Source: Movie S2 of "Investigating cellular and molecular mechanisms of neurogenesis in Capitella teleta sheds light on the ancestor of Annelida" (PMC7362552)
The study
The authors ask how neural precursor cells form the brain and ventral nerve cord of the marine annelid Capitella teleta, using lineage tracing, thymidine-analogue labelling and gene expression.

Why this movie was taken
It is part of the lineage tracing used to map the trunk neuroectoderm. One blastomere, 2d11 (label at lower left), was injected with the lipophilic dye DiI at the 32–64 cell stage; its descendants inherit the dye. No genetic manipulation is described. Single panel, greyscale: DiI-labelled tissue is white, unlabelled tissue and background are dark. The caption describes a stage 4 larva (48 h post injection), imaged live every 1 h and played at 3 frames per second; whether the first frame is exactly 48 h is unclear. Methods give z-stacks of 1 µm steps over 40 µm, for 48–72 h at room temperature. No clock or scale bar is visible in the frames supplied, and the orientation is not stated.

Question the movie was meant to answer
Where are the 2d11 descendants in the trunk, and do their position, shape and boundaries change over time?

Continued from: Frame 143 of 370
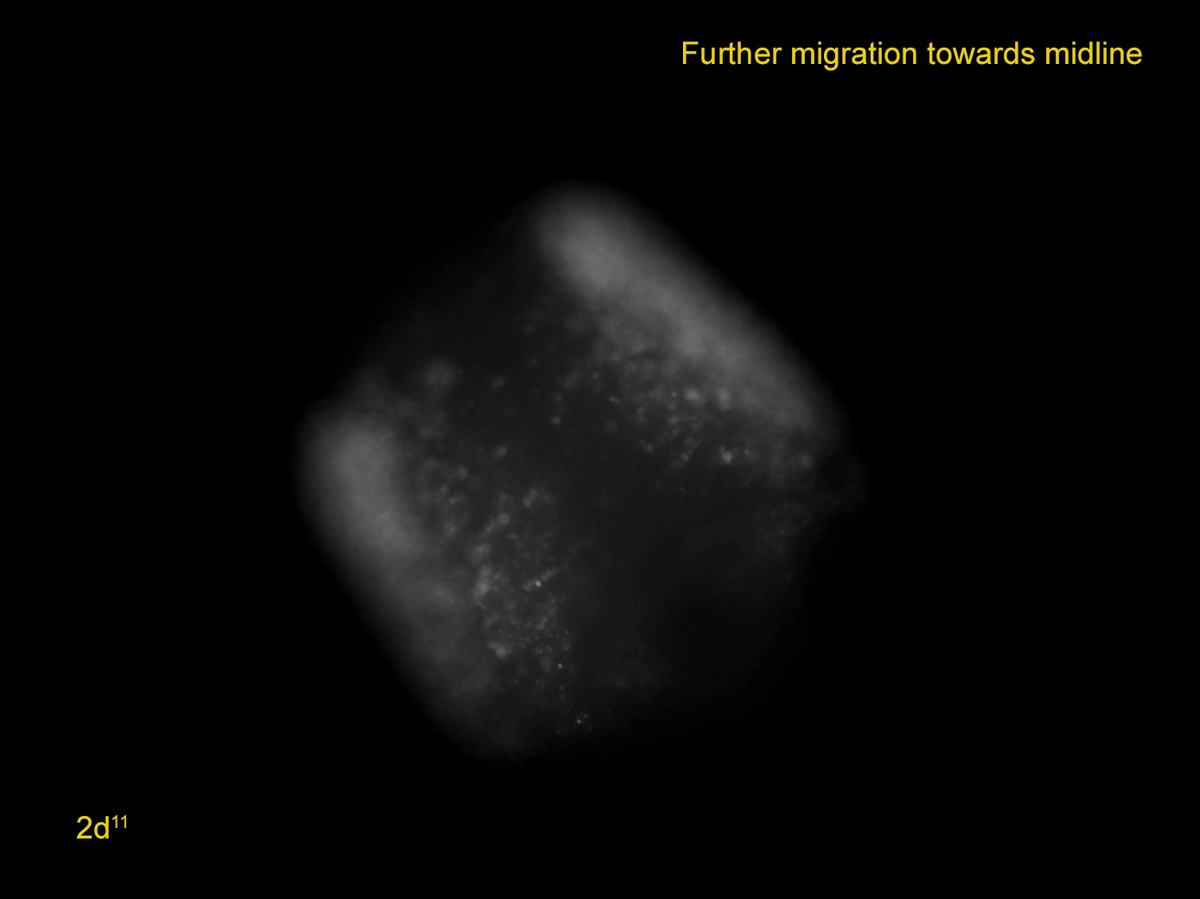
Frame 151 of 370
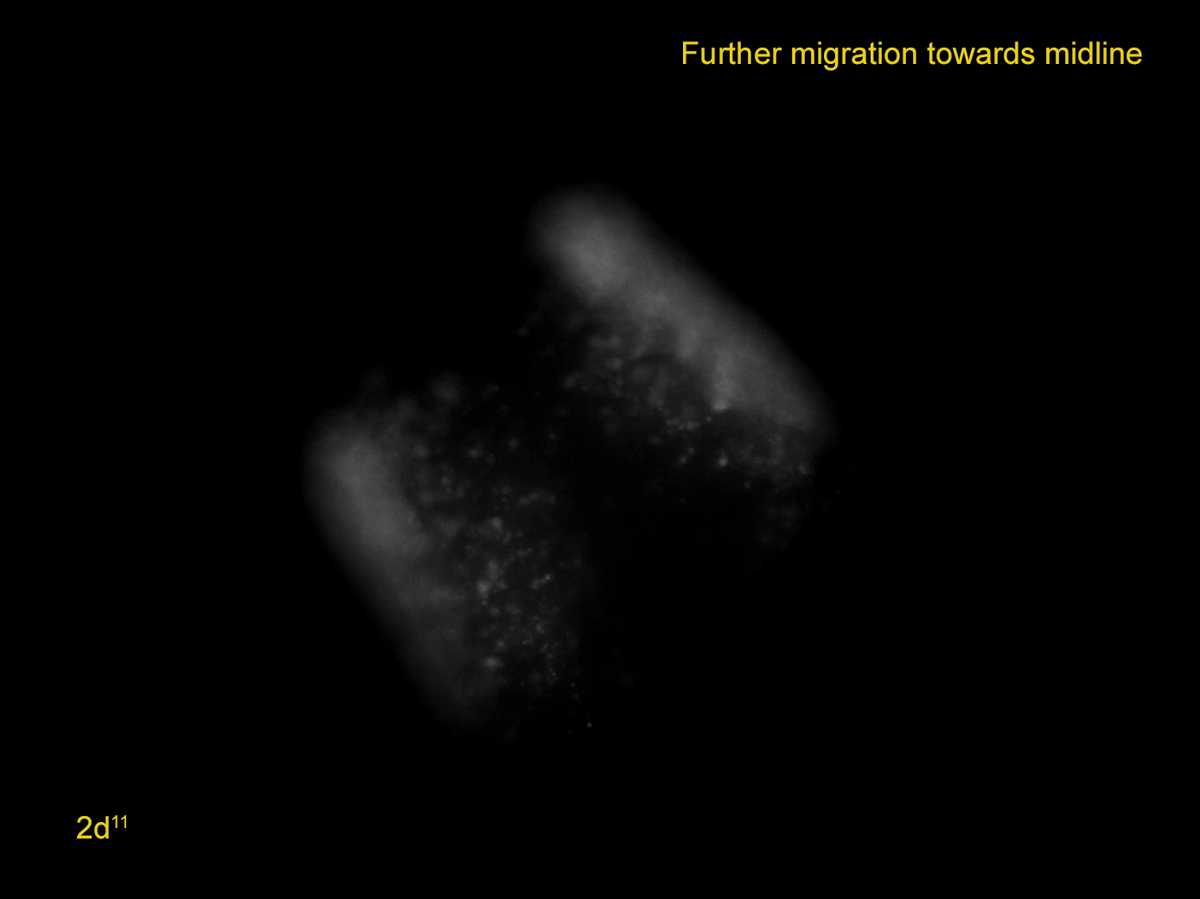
The 2d11 clone mostly holds its position, and its medial domains now look like a fairly stable tissue arrangement. Several distinctive grains, including a short row and a bright cluster on the grainier flank and a bright spot on the opposite flank, can be matched between the frames with only small shifts. The inner margins do not clearly advance, and the central ventral gap stays free of labelled cells, so the "Further migration towards midline" named by the movie is not resolved here.

At the end that had narrowed earlier, scattered grains still lie between the flanks, but those nearest the less grainy flank are fainter and no farther inward. That weakens my suggestion of local migration there. The glow across the gap has faded again with the overall signal, so its return was probably optical.

Grains that keep their place are compatible with labelled cells settled among unlabelled neighbours, or with DiI-filled vesicles inside stationary cells. Slow intercalation or movement in depth could still go unseen.

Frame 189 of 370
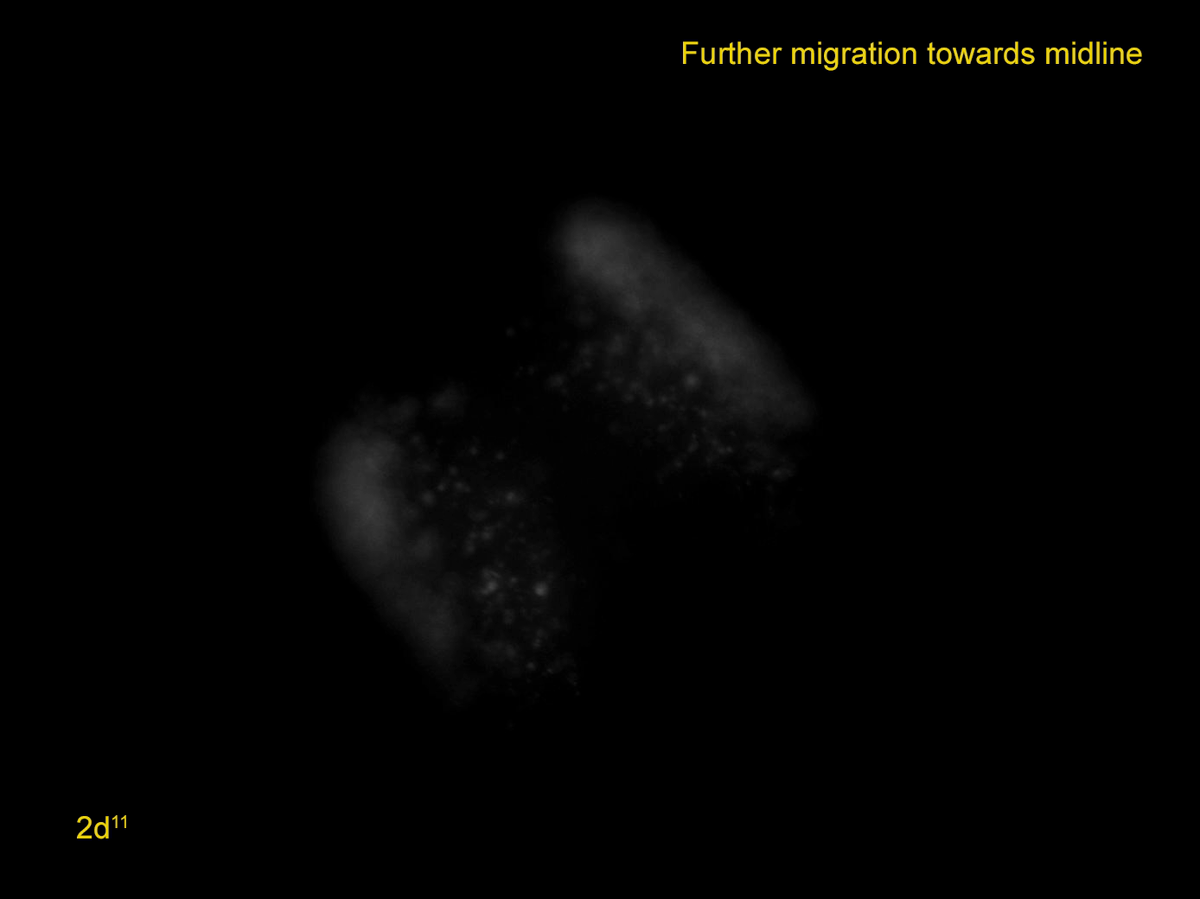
The 2d11 clone again holds its place beside the ventral midline, with no clear inward migration despite the movie's title. On the grainier flank, the bright cluster and the neighbouring row, now one compact spot, stay almost the same distance apart. This supports a stable local arrangement of labelled cells, or of DiI-filled vesicles inside them.

The opposite flank is less settled than I suggested: its bright spot can no longer be followed with confidence, and the labelled lobe that joined it to the outer band has given way to separate grains. Labelled ectoderm may be rearranging or moving inward there, as neural precursors do, but a small focus change would also swap one set of grains for another.

The central gap stays free of obvious labelled cells. The outer bands look slightly narrower and shorter, yet the signal fades too, most strongly late in the interval, so this is not good evidence that the trunk contracted or that cells were lost.

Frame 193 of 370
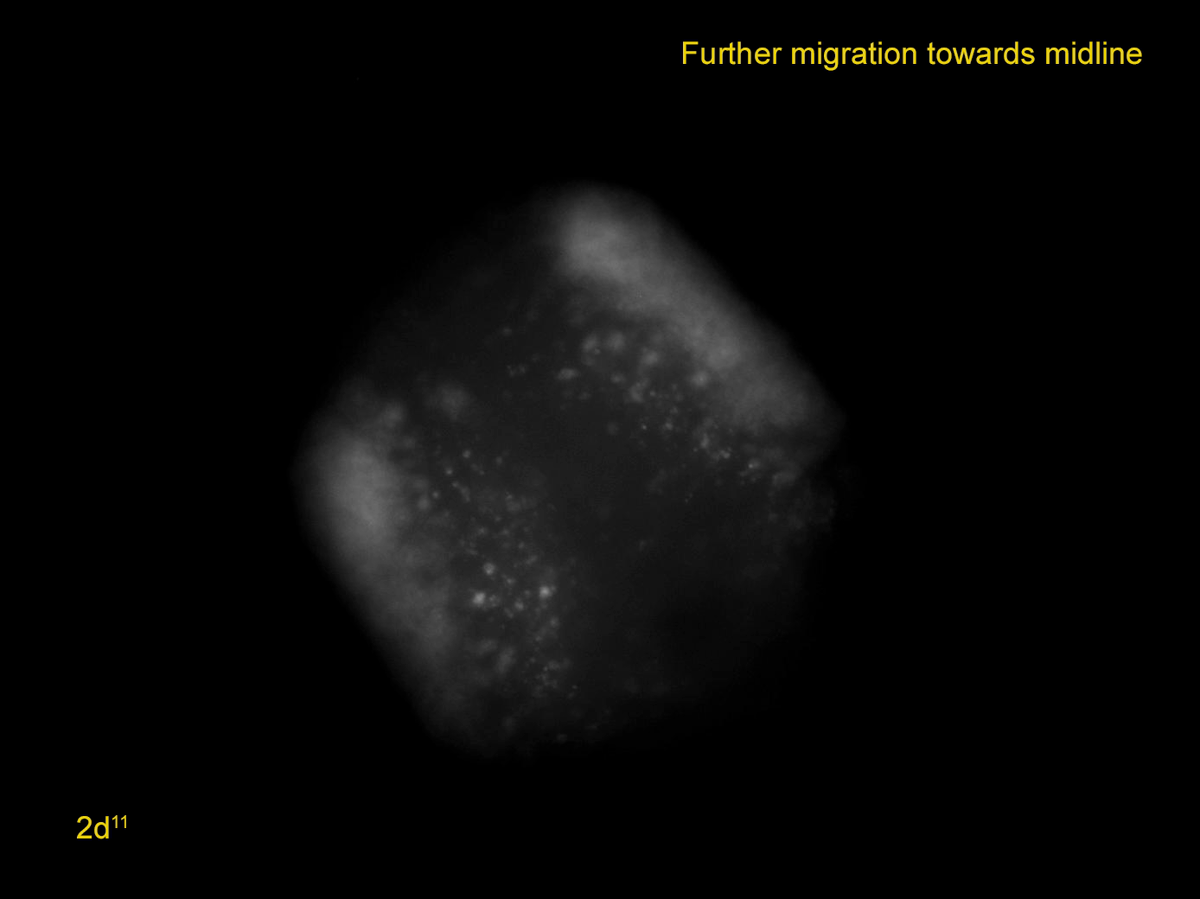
The 2d11 clone has not lost the lateral tissue that seemed to shrink earlier: both outer bands return to their former breadth as the whole signal brightens, so that thinning was mostly optical. The glow across the body returns too and again traces a continuous trunk between the flanks. Its coming and going with overall brightness still makes it weak evidence for a dorsal connection.

The medial domains largely keep their layout. On the less grainy flank, several broad, rounded patches stand out where only faint ones lay before. They have the size and softness expected of slightly defocused labelled cells, with finer points between them that could be vesicles. Their return weakens my suggestion that labelled tissue there was rearranging or ingressing. On the other flank, the bright cluster now resolves into separate spots, through sharper focus or a small local shift.

A few faint grains appear inside the central gap, but brightening could reveal them, and neither margin clearly advances. Migration toward the midline remains unresolved.

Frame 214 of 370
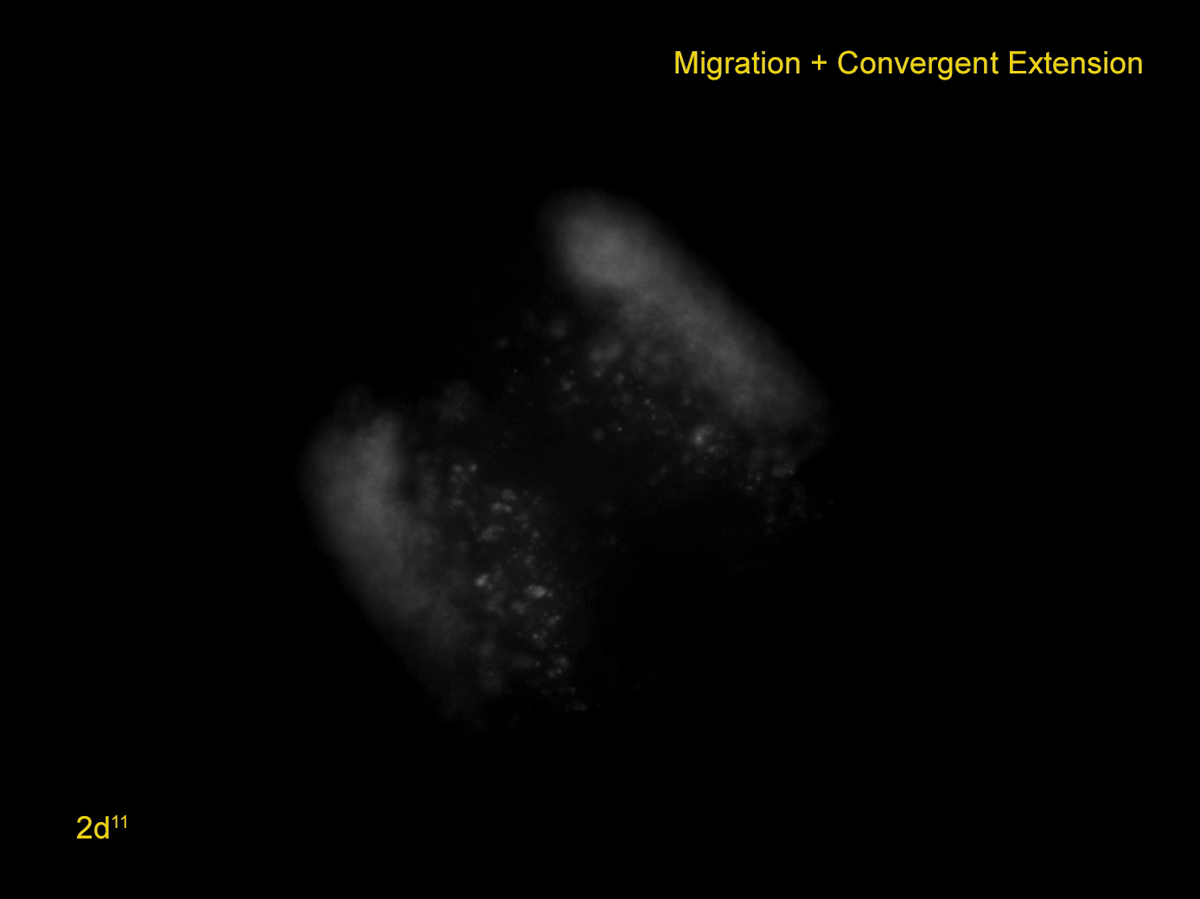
The 2d11 clone shows some local rearrangement, but not the combined narrowing and lengthening that the movie's new label, "Migration + Convergent Extension", implies. On the less grainy flank, one rounded labelled spot ahead of the margin drifts steadily inward by a few percent of the body width, and broad patches behind it shift slightly the same way. A brighter cluster farther along that margin barely moves, so a simple shift of the whole larva is unlikely, although a small tilt or focus change could still contribute. The spot stays visible as the signal dims, so at least this labelled cell or fragment in the gap is not just a product of brightening.

On the grainier flank, the medial domain now looks like a more compact strip beside the midline. Intercalation could produce this, but its medial edge does not clearly advance, its length does not increase, and fainter lateral grains may simply have dimmed. The loss of the body glow again follows overall signal.

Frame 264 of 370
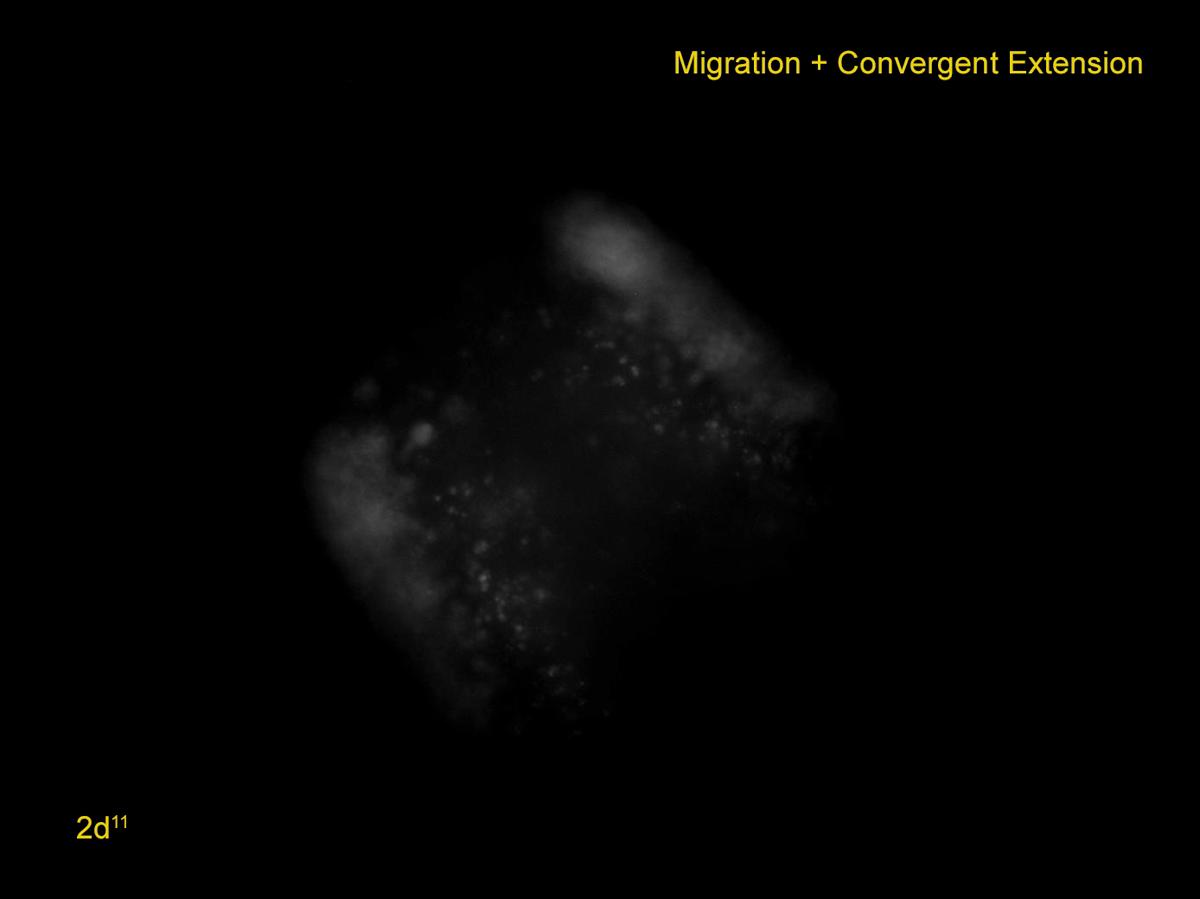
The 2d11 clone does not close on the ventral midline here: neither medial margin advances as a front, and the outer bands do not lengthen. On the opposite flank, however, the lone spot whose inward drift I reported keeps going, by another three to four percent of the body width, then slips back about half of that as the signal falls. It stays recognisable throughout, so it is a persistent labelled cell or fragment moving slowly, or a patch of body wall that tilts and partly returns. On the grainier flank, one bright point stays nearly fixed while the grains nearest the midline thin out, so the compact strip I described has not persisted. Those cells could be moving inward or outward, but a small focus change would also swap grains, and dimming would hide some.

The clearest change is a compact rounded body that appears abruptly, early in the interval, beside the earlier-narrowed end of the grainier flank's outer band, then holds its place. A softer rounded body, already present nearer the midline, stays beside it, so it is not unique. It persists as overall signal falls, so brightening alone cannot explain it. It is probably a labelled cell or small cell group that has come into focus or rounded up. By the end it has a short tail toward the band, possibly a cell extension or an overlapping neighbour; its identity is unknown.

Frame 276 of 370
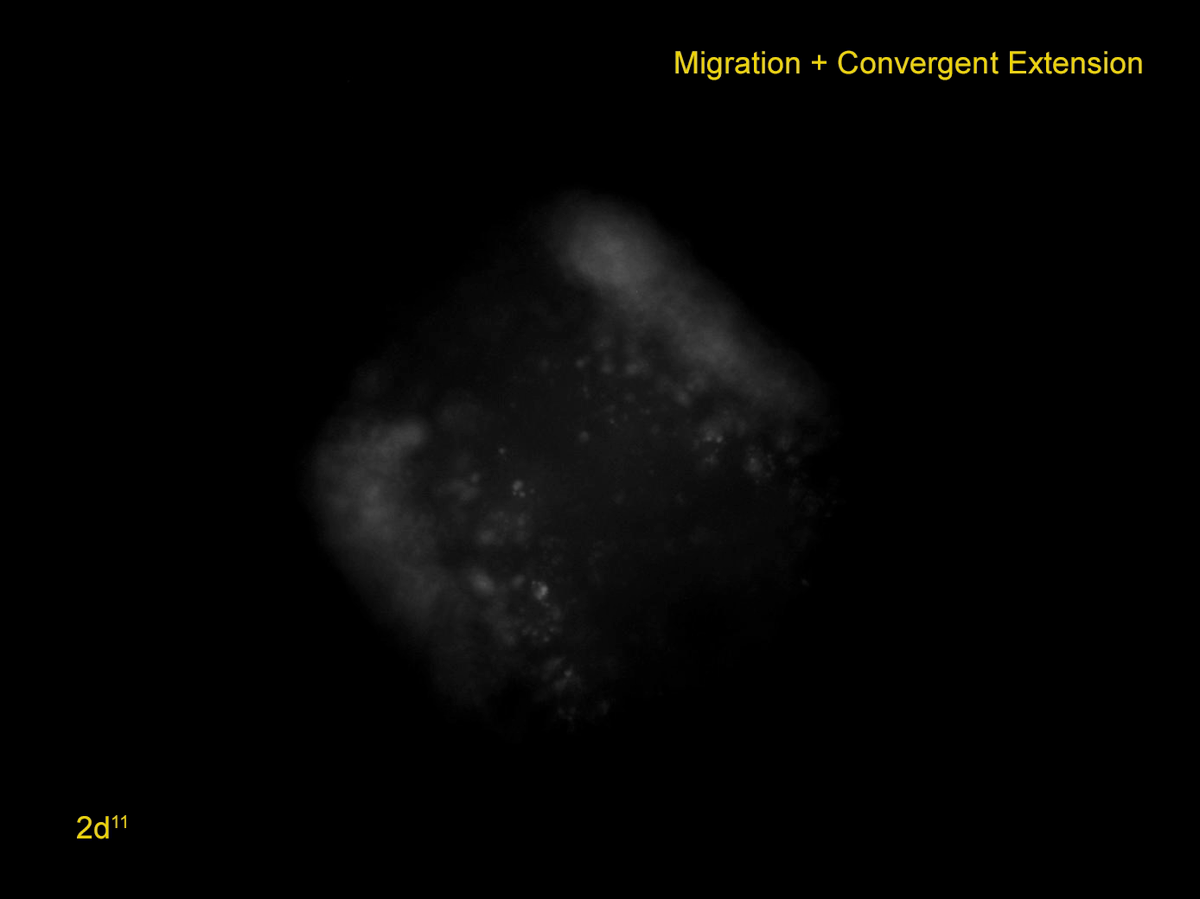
The medial domains of the 2d11 clone probably keep their layout, although the grains now look closer to the ventral midline. On the flank with the rounded body, sharp lateral grains soften into broad patches almost in place, while a faint grain and a diffuse patch nearer the midline sharpen into bright clusters. The swap happens early, then holds. The opposite flank shows similar lateral blurring. This fits a focal plane moved toward the ventral surface better than cells migrating together.

The returning medial signal suggests that the thinning I described there was largely optical, not cells leaving. The clusters combine soft patches with sharp points, as expected if cells with labelled membranes also hold DiI-filled vesicles.

The rounded body blurs and joins the outer band without moving far. It was probably part of that band or a cell touching it, so its earlier isolation says little about rounding up. The bands do not lengthen, so convergent extension remains unresolved.

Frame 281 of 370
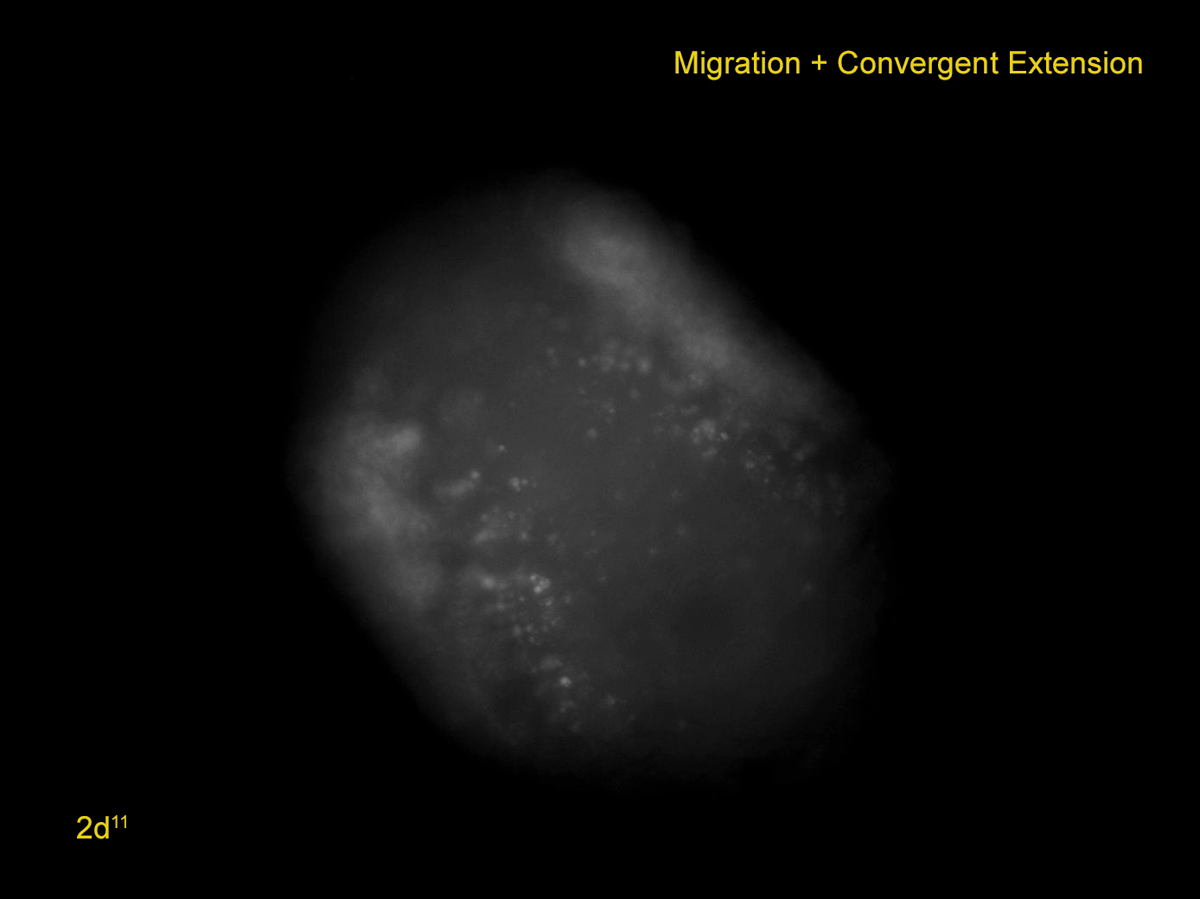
The 2d11 clone keeps its medial layout, which strengthens the view that its labelled cells are mostly staying put rather than streaming toward the ventral midline. On the flank with the rounded body, the clusters nearest the midline remain almost where they were, while the blurred patches lateral to them break back into distinct grains. Medial and lateral grains are now visible together, so the earlier apparent swap was probably a change of focus, as I suggested, not cells moving from one zone to the other.

On the opposite flank, the lone spot ahead of the margin moves back toward its flank by about two percent of the body width, and the matched grains behind it shift the same way, though by less than one percent. This could be local rearrangement or tilt, and it is the reverse of an advance. Faint grains in the gap were partly visible before and stand out as the whole signal brightens.

The returning body glow reveals more of the trunk outline, so its larger appearance is not growth. A dark round spot on the midline near the loose-cell end, probably the mouth, shows again within the glow. Neither band clearly lengthens, leaving convergent extension unresolved.

